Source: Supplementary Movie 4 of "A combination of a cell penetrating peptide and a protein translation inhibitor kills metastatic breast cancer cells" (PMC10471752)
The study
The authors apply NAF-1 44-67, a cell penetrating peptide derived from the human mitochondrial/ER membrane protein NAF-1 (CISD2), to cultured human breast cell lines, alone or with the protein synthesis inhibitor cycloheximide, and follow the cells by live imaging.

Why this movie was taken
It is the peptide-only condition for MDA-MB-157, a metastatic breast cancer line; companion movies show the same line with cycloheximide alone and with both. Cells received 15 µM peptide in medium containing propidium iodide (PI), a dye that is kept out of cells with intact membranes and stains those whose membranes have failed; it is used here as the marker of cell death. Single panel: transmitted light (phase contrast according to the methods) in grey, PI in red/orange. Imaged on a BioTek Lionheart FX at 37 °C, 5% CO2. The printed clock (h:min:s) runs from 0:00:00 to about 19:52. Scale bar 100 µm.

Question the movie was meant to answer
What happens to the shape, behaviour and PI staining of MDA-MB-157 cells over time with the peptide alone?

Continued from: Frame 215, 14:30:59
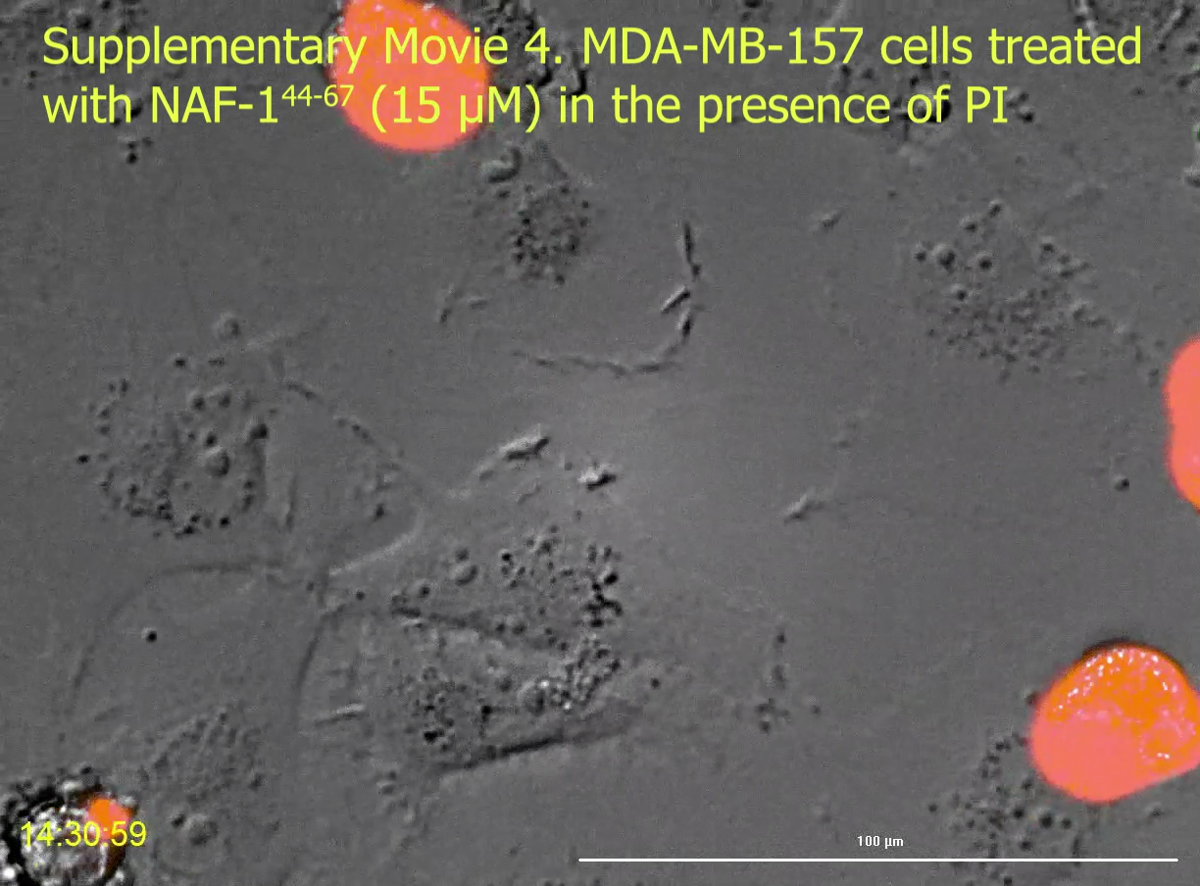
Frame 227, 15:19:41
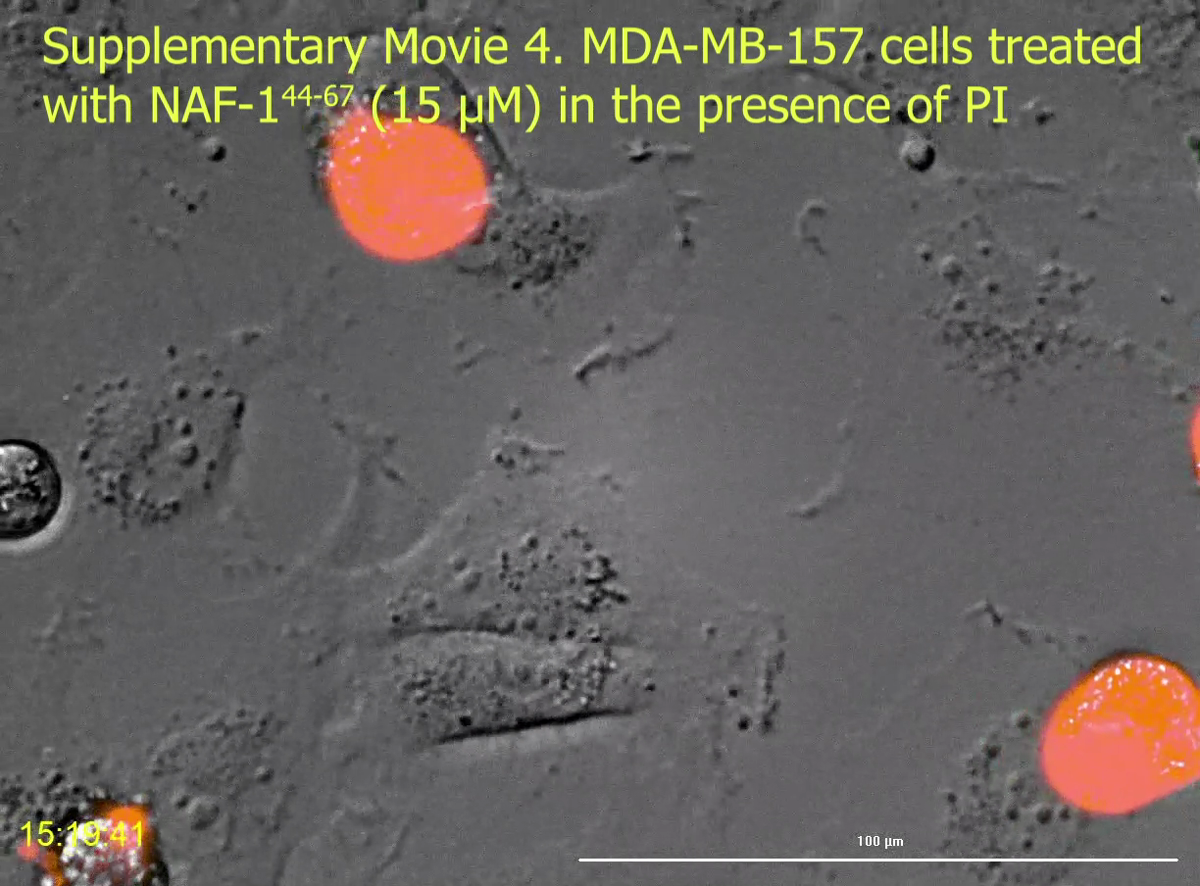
The dying cell at the lower left edge is leaking at more sites: PI, confined mainly to one side at 14:30:59, marks a second patch at the field's edge by about 15:00 and spreads patchily over the knobbly, refractile cell by 15:19:41. This fits a partial leak advancing through a fragmenting cell, although a second dying cell may contribute.

The second corpse moves about 18 µm back toward the granular neighbour beneath it, mostly after 14:40:44. That cell barely shifts, but its margin now runs along the corpse and pulls into a taut, concave edge. Local contraction or recoil of a tether probably drew the corpse back, so this cell too seems able to hold a contact with it; enclosure is not demonstrated.

The lower of the paired central cells softens its outline, then tightens into a band with two sharp edges, showing reversible actomyosin tension after 15 hours.

A smooth, PI-negative sphere about 16 µm across enters at the left edge from about 15:00. It could be loose, mitotic or dying; the visible spread cells still exclude PI.

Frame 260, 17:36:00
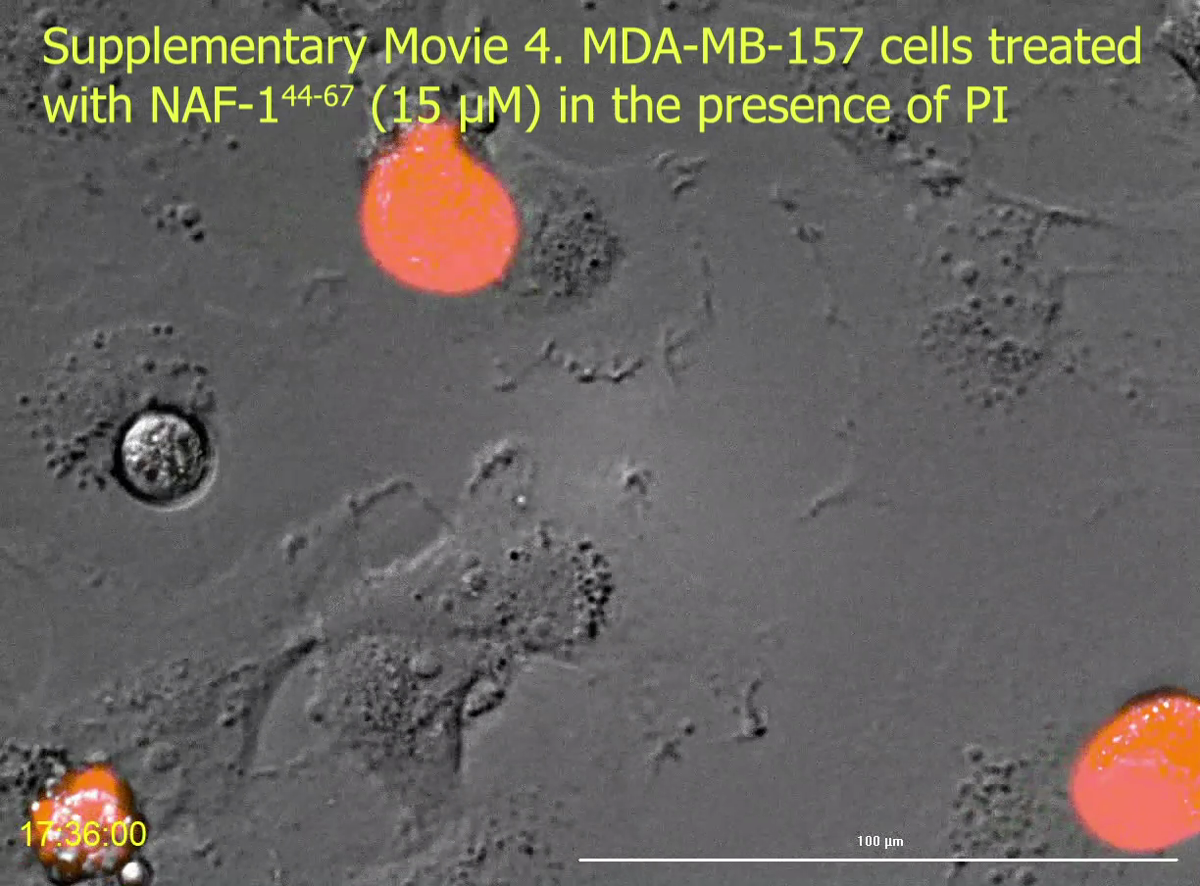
The dying cell at the lower left edge is losing its membrane barrier across nearly its whole body. PI is still patchy at 16:22:58 but covers most of the blebbed mass by 17:11:39. At 17:36:00 this mass is still lobed, with a few unstained blebs, so it has not swollen into a smooth sphere as the second cell did. Breach without obvious swelling suggests that its separate lobes leak individually.

The smooth sphere moves about 25 µm, mostly before 16:22:58, and comes to rest over a spread cell, probably loosely attached and carried along. It shows no PI for more than two hours, then faint, unsteady specks inside it from about 17:16, possibly the start of a leak. It has not divided in 2.5 hours, but time alone does not exclude mitosis: an untreated cell of this line in the companion movie stays round for about 2.4 hours before it divides, although that cell is larger, about 20 µm across.

The second corpse first moves upward, then back about 20 µm, becoming a teardrop whose neck points to debris near the upper edge. This supports an anchor there as well as beside the granular cell.

The lower paired cell tilts, contracts into a triangle by 17:11:39, then re-spreads between taut concave edges. No spread cell takes up PI.

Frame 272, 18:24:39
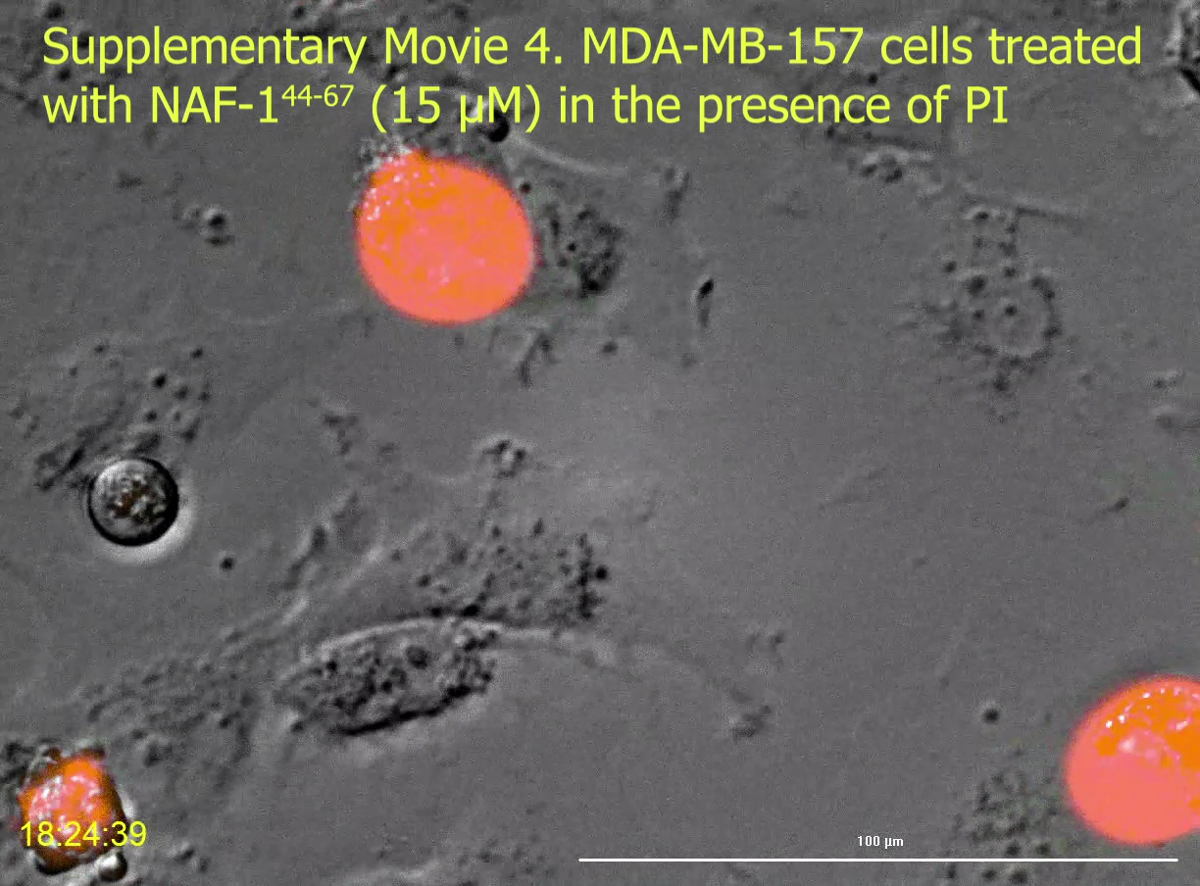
The smooth sphere is probably losing its membrane barrier, which makes mitotic arrest less likely than dying. Its earlier unsteady PI specks remain faint at 17:50:37, then gather into a small, steady central patch from 18:05:12 through 18:24:39, while the sphere stays about 15 µm wide. Weak, confined signal without swelling fits an early partial leak, with dye probably reaching condensed or fragmented DNA, as in the second cell's slow phase.

The spread cell beneath it remains PI-negative and active: from 17:40:52 it extends a tapering process toward the second corpse, and the thickened tip appears to touch it by 18:14:57. This could be a probing protrusion, but no engulfment is visible. The corpse then loses its teardrop neck within ten minutes and becomes rounder, so the pull from its upper anchor has probably eased; its greater width may partly reflect a focus shift.

The lower paired cell withdraws its lower extension by 17:50:37 and tightens into a sharp-edged spindle, consistent with actomyosin contraction after 18 hours of peptide.

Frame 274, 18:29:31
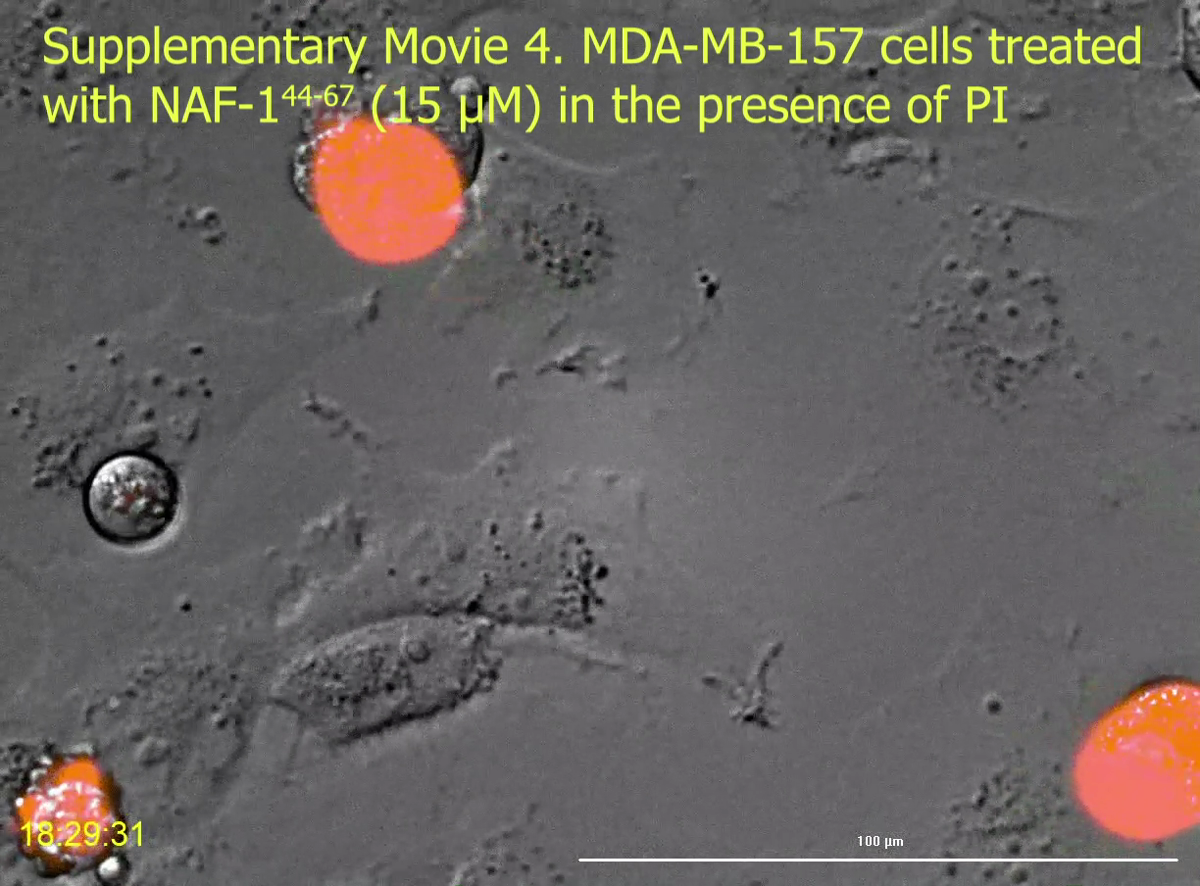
The second corpse is pulled back toward the field's upper edge, moving about 12 µm in five minutes while the granular cell beside it shifts only a few micrometres and flattens. That cell is therefore unlikely to be the one pulling, and the upper anchor has probably tightened again. The spread cell's process has not held the corpse: a small tip-like remnant stays behind, about 8 µm from its edge.

PI now fills a disc about 25 µm across, against 29 µm before, so the earlier width was partly focus. Unstained crescents, granular on one side and smooth on the other, flank it within an outline about 31 µm wide. They could be blebs, debris or a PI-negative cell pressed around or beneath the corpse; movement between the two exposures could also offset them. Engulfment remains unproven.

The smooth sphere keeps its small internal PI patch and 15 µm width, so its probable leak has not accelerated. The lower paired cell softens and re-extends slightly below, and central ruffles rearrange, showing that actin remains active in PI-negative survivors.

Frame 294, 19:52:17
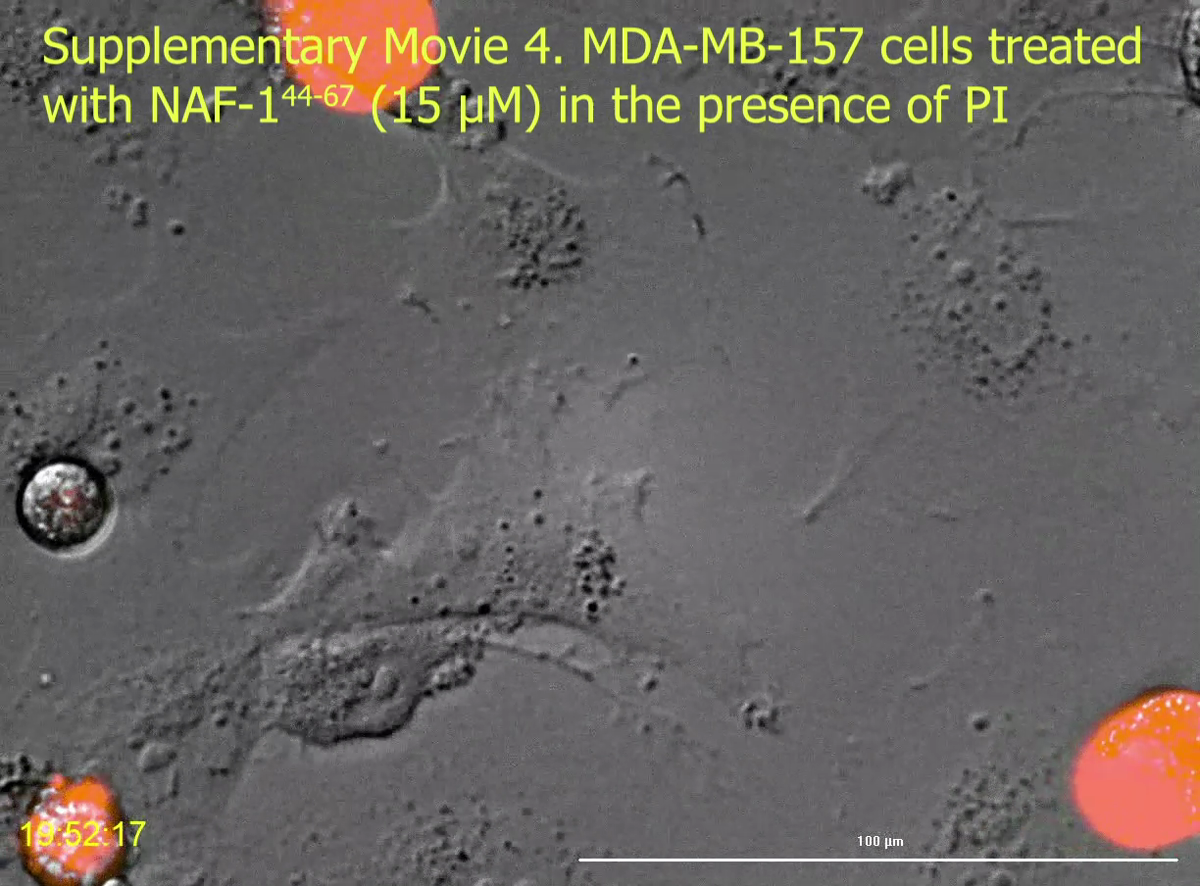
After nearly 20 hours of peptide, death remains uneven: the smooth sphere leaks slowly and only partially while its spread neighbours stay PI-negative. Its internal PI patch grows about fourfold in area over this interval, from roughly 5 to over 20 µm², and is brighter from about 18:45. It never fills the cell, whose width stays near 15-16 µm. The leak is therefore advancing, but after about two and a half hours of intermittent then steady signal there has been no final rupture. Its drift of about 11 µm suggests loose attachment. At the lower left, a small PI-positive knob appears on the already stained, lobed cell by 19:42:32, so that corpse is still blebbing or shedding debris.

The second corpse moves about 25 µm toward the upper edge, nearly all of it by 18:49:00, and is then partly out of view. The granular cell barely follows and a curved margin remains where they met, so that contact has probably let go or stretched thin while the upper anchor held.

The lower paired cell shortens and becomes angular by 19:37:40, then re-spreads slightly, while its right-hand strap broadens into a thin, double-edged sheet. Actomyosin thus still works in the survivors. No fully visible spread cell has taken up PI, and one small field is too little to attribute the few deaths to the peptide.

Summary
MDA-MB-157 cells keep their shape by balancing actin protrusion, adhesion and actomyosin contraction, while an intact plasma membrane excludes PI. During 20 hours of peptide, most spread cells kept doing both. They ruffled, contracted, re-spread, retracted tails and migrated from 0:24 to 19:52, which requires ATP and regulated adhesion turnover.

A few cells died at different times, and those seen leaking with enough in view were rounded or blebbed. A loose sphere filled with PI between 0:34 and 0:43. A second cell, probably an attached granular cell that rounded up, blebbed from 1:42, leaked slowly into a compact, probably condensed nucleus from about 2:21, then filled and swelled within ten minutes by 5:45. This resembles apoptosis followed by secondary necrosis, though no caspase marker tests that. Another PI-positive body entered from the right by 11:45. A blebbed cell at the lower left, first announced by a PI-positive body at 12:53, was mostly stained by 17:11. A smooth sphere probably began leaking around 17:16; its PI patch kept growing but filled only part of the cell at the end.

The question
Descriptively, the answer is clear for this field: with peptide alone, most MDA-MB-157 cells stay attached, motile and PI-negative, while a few rounded or blebbed cells become PI-positive. The frames at 0:00:00, 2:30:50, 7:08:07, 14:30:59 and 19:52:17 show this, the last with PI-negative spread cells beside stained corpses. Spread cells often look flatter later, but focus and contrast also change.

The companion movies set the scale. Untreated MDA-MB-157 cells (Movie 3) also ruffle, migrate, carry dark granules and include rounded PI-negative cells; one divides at 18:49, and apart from small stained specks one PI-type positive body enters at the edge from about 16:20. With cycloheximide alone (Movie 5) several cells are PI-positive from the start and their number does not clearly rise. With peptide plus cycloheximide (Movie 6) cells become PI-positive from 0:02 and all those in view are stained by about 1:04. The peptide alone therefore spares most spread cells that the combination kills quickly.

The movie cannot show whether the peptide caused the few deaths. They are more numerous than in the untreated field, but each condition is one small field, display settings may differ, and several dying cells entered already rounded. Sublethal stress in survivors would also escape PI.

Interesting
1. Membrane failure followed different courses. The second cell leaked for over three hours, then filled within ten minutes; the first filled quickly; the lower left cell stained lobe by lobe without obvious swelling; the smooth sphere leaked for about 2.5 hours without rupturing. Apoptosis may end in a separate rupture step. I am confident of the timing, but not the mechanism. Annexin V, a caspase-3/7 reporter and caspase inhibition would test it. NINJ1 knockdown should be read by release of large proteins as well as dye: in mouse fibroblasts its loss reduced LDH release, but not small-dye entry, during secondary necrosis [PMC10657445].

2. The second corpse repeatedly moved and pivoted on debris beside a living cell. A strand already linked it to the upper central cell at 2:45 while it was still dying, and the link is clearest at 11:06 to 12:04. Later, a different granular neighbour and an unseen anchor at the upper edge took over the contact. Living cells may tow corpses by adhesive tethers. I am moderately sure of a contact, less sure who pulls, since the corpse often moved while the visible neighbour stayed put. Membrane and actin labels with myosin II inhibition would help.

3. Corpses remained strongly stained for many hours beside neighbours, without visible engulfment. This could mean poor clearance by these cells. Confidence is low to moderate, because single-plane images can miss partial enclosure. Confocal imaging with a pH-sensitive corpse label, with and without peptide, would test it.

